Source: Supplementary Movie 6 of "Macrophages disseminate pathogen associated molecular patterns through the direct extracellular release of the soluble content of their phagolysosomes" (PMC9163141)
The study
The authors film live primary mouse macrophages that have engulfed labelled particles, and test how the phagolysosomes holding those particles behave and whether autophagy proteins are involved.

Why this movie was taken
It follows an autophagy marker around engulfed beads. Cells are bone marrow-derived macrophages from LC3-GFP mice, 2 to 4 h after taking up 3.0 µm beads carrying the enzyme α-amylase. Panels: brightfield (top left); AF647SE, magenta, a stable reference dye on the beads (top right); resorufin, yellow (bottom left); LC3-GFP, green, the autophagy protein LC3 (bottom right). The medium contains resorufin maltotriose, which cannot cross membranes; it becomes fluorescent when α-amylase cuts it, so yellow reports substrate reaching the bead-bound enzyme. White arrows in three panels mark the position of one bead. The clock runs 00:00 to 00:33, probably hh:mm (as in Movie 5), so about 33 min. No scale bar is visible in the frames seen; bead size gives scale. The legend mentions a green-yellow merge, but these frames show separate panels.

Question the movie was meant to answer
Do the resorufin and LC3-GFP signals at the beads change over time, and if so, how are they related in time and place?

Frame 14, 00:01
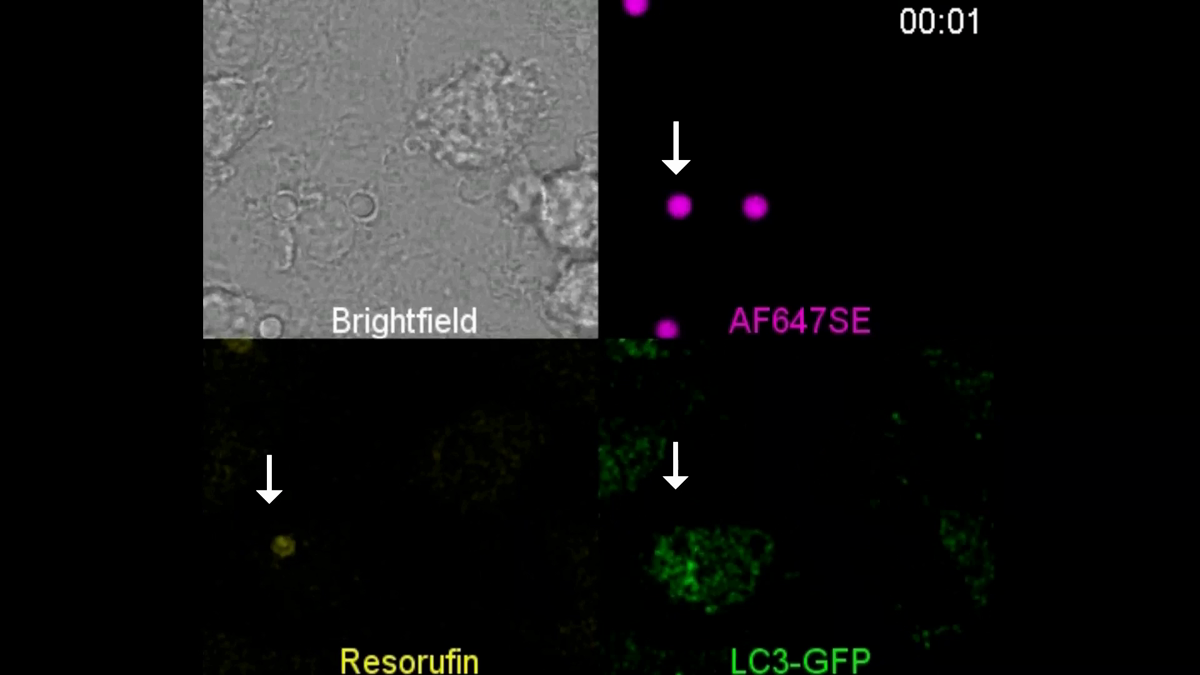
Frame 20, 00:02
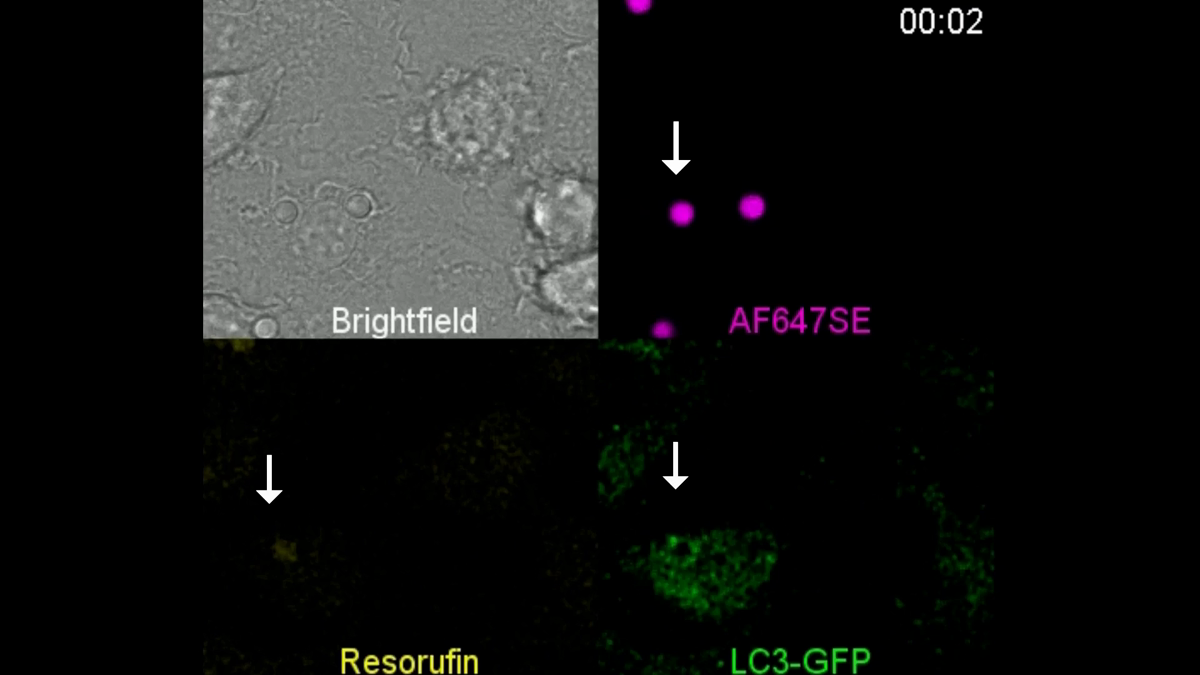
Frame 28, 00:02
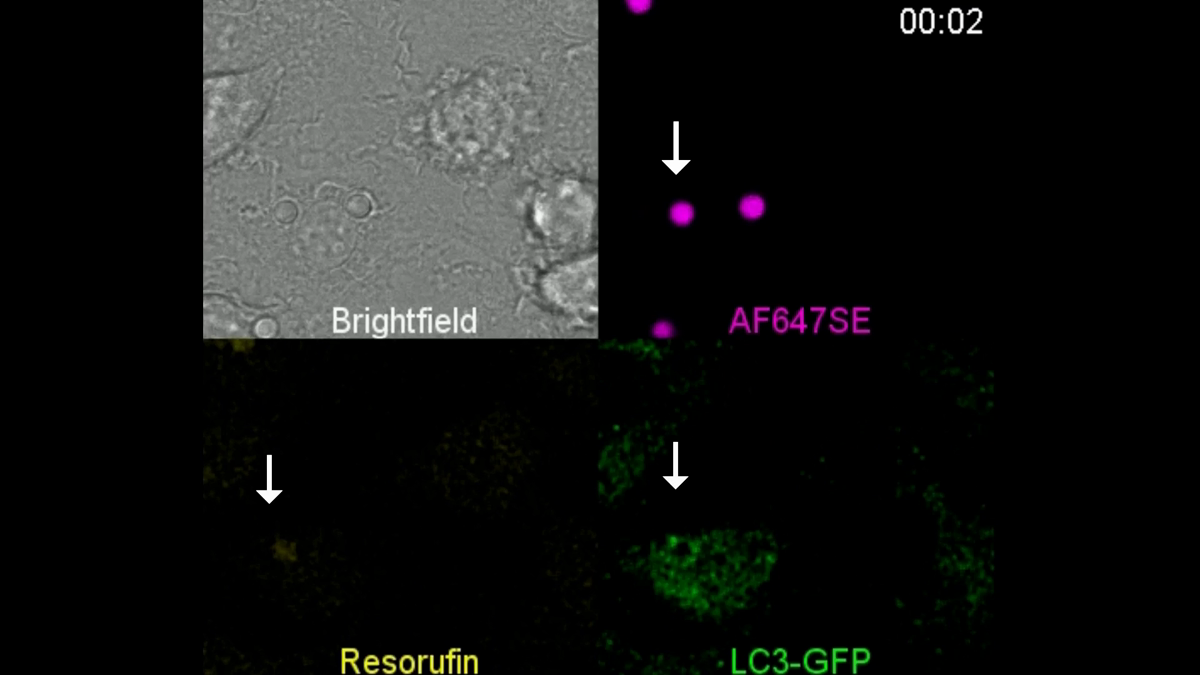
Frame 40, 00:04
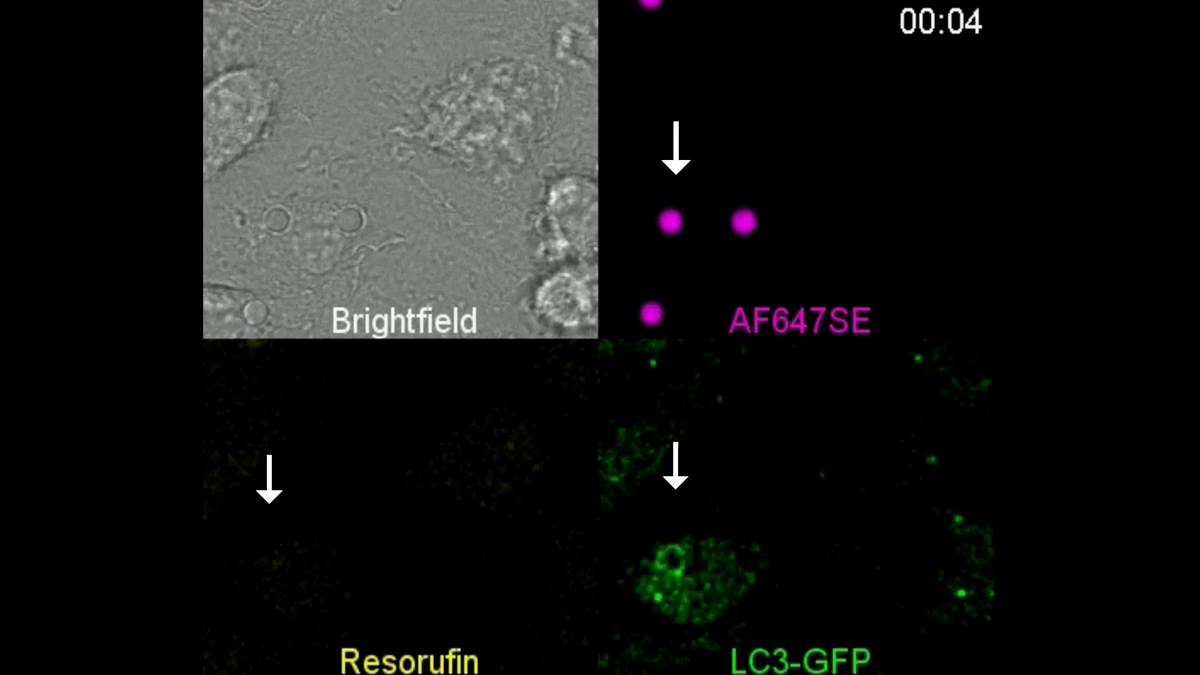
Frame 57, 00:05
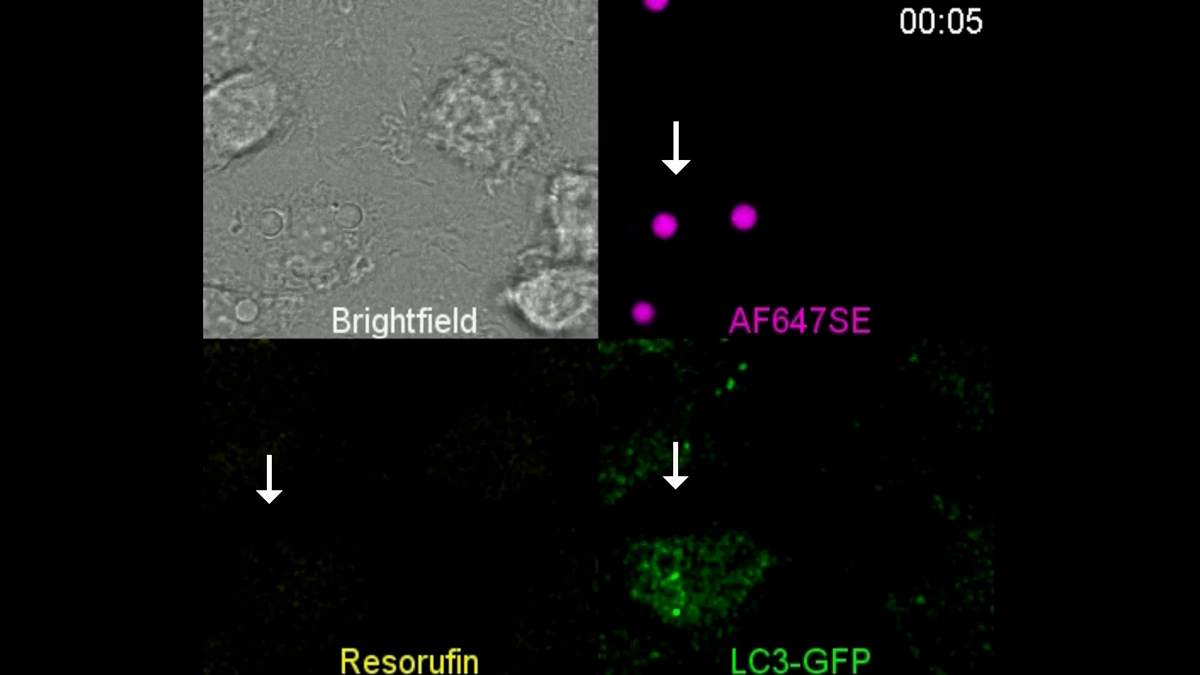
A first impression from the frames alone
One phagolysosome runs the same resorufin-then-LC3 cycle four times. Seen: resorufin appears at 00:01, 00:07, 00:16 and 00:27, is back at background by 00:03, 00:10, 00:18 and 00:33, and a recognizable LC3 ring follows one to two minutes after each onset at the same bead. Inference: the compartment reaches a substrate-cutting state and leaves it repeatedly without being destroyed, so the coated state is neither a terminal fate nor lasting protection. A persistent weak spot, repeated delivery of medium by vesicle fusion, or pH swings acting on stored substrate could each drive the cycle. The background does not predict recurrence at one bead.

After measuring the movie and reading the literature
One bead compartment brightens and recoats four times
In one macrophage, one compartment holding a swallowed bead showed four separate pulses of a signal that reports outside substrate reaching the bead, and after each pulse began a coat of the autophagy protein LC3 rose, strongly three times and weakly once.

Macrophage phagolysosomes in this study briefly open to the medium and release soluble contents, which the authors call eructophagy. The first reader saw one bead's compartment give a substrate signal four times, each followed by an LC3 coat. That holds for 4 of 4 pulses at one phagolysosome in one cell: three strong coats, one weak.

What could not be tested comes first. The movie has no pH dye, fluid tracer or z-stack, so opening, resealing and the cause of the LC3 wave are inferred. The test for opening-prone beads came out negative on the 24 well-tracked control beads of Movie 5: 20 silent, three with one pulse, one with two, as chance predicts.

The movie contains 34 real images, about one per minute. At the arrowed bead resorufin is on at minutes 1-2, 7-9, 16-17 and 27-32 (23-53 display units) and near background otherwise. A second bead in the same cell never exceeds 0.6. LC3 ring contrast peaks 2-3 min after each onset and lags resorufin by one image (r=0.77, highest of 34 circular shifts). The reference dye changes by about 1%, with a weak trend (p=0.06), so focus is unlikely but not excluded. LC3 returns clearly to baseline only after pulses 2 and 3. It was still slightly raised when pulse 2 began, and the last coat outlived the film.

Recurrence is in the source paper: the text describes multiple cycles and Supplementary Fig. 2 plots them. LC3 after resorufin is in Fig. 5c for one event; asked why, the authors said they do not know. I did not find LC3 coming and going repeatedly at one phagolysosome stated or plotted, nor the 6-11 min spacing. Fig. 3 and Supplementary Fig. 3 were read as legends only.

In other movies, Movie 4 shows two pulses, probably at one bead. In Movie 5 two sites flashed about four times each, but they show little reference dye and were picked by eye, so the simulation built on them carries little weight. No other movie has LC3.

Repeated opening, each eliciting a transient coat, is the best reading (about 80%). Neutralisation driving V-ATPase-ATG16L1 lipidation is a published possibility; the authors prefer dispersal of autophagosomal membrane after fission. Neither is tested here, and a 'weak spot' is not shown. The nearest independent parallel is neutrophil phagosomes that reopen and re-recruit a PIP3 reporter.

Overall: real, n of one, largely anticipated. What remains is a coat that can reset, testable by counting LC3 waves per opening across the authors' existing tracks.

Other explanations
1. Pinocytic vesicles deliver substrate without opening (10%). For: nothing in this movie excludes it; a reviewer raised it. Against: authors report flashes immediately after substrate addition (Supp Fig 3b, legend read) and simultaneous dextran loss.
2. pH swings acting on stored substrate (5%). For: amylase and resorufin brightness depend on pH (established). Against: needs retained substrate; same evidence as above.
3. Membrane damage and repair (5%). For: damage can drive direct LC3 conjugation (PMC10561555, abstract only). Against: authors saw no cytosolic GFP entry, and LLOMe rupture gave no resorufin until cell death.
4. Focus or drift (<3%). For: weak brightness trend, p=0.06. Against: brightness changes about 1%, and bead B in the same cell stays silent.
5. Chance repeats at a uniform rate (cannot tell). For: 24 tracked Movie 5 beads fit chance. Against: the simulation with two extra sites gives under 5 in 100,000, but that sum is post hoc, leaves out other detections listed in a check, assigns AF647-poor sites to beads, and assumes 32-100 beads. I do not rely on it. The authors also chose the Movie 6 bead for display, so its four pulses are not a rate.

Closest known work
PMC9163141 (source; opened): same recurrence by pH and peptide loss, and same LC3-after-resorufin order in one event. Left as new: LC3 rising again with each repeat at one phagolysosome, and the short spacing.
PMC12444860 (passages opened), nearest independent: neutrophil phagosomes in zebrafish repeatedly lose and regain a PIP3 reporter, read as re-opening and re-closing, beads included; it discusses eructophagy. Differs: neutrophils, soon after uptake, PIP3 not LC3, unsealed cups.
PMC9082624 (passages opened): neutralisation increases V-ATPase assembly and recruits ATG16L1 for LC3 lipidation; GFP-LC3A lasts over 20 min on zymosan phagosomes. Differs: one recruitment, not cycles.
PMC10561555, PMC11939036 (abstracts only): damage-driven LC3 lipidation; repeat cycles not mentioned in the abstracts.

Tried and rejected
Focus and drift: about 1% brightness change; weak trend p=0.06. Held frames: about ten per image, so n is 34, not 332. LC3 leading resorufin: rejected (lag -1 r=0.08), at 1 min sampling. Longer pulse gives bigger coat: durations 2, 3, 2, 6 with peaks 83, 103, 58, 93, no clear relation. Lengthening intervals 6, 9, 11 min: three values only, not claimed. Opening-prone beads: negative on 24 tracked beads; two repeat sites found by eye afterwards and the simulation built on them not relied on. First Movie 4 pass picked up the panel label; redone.

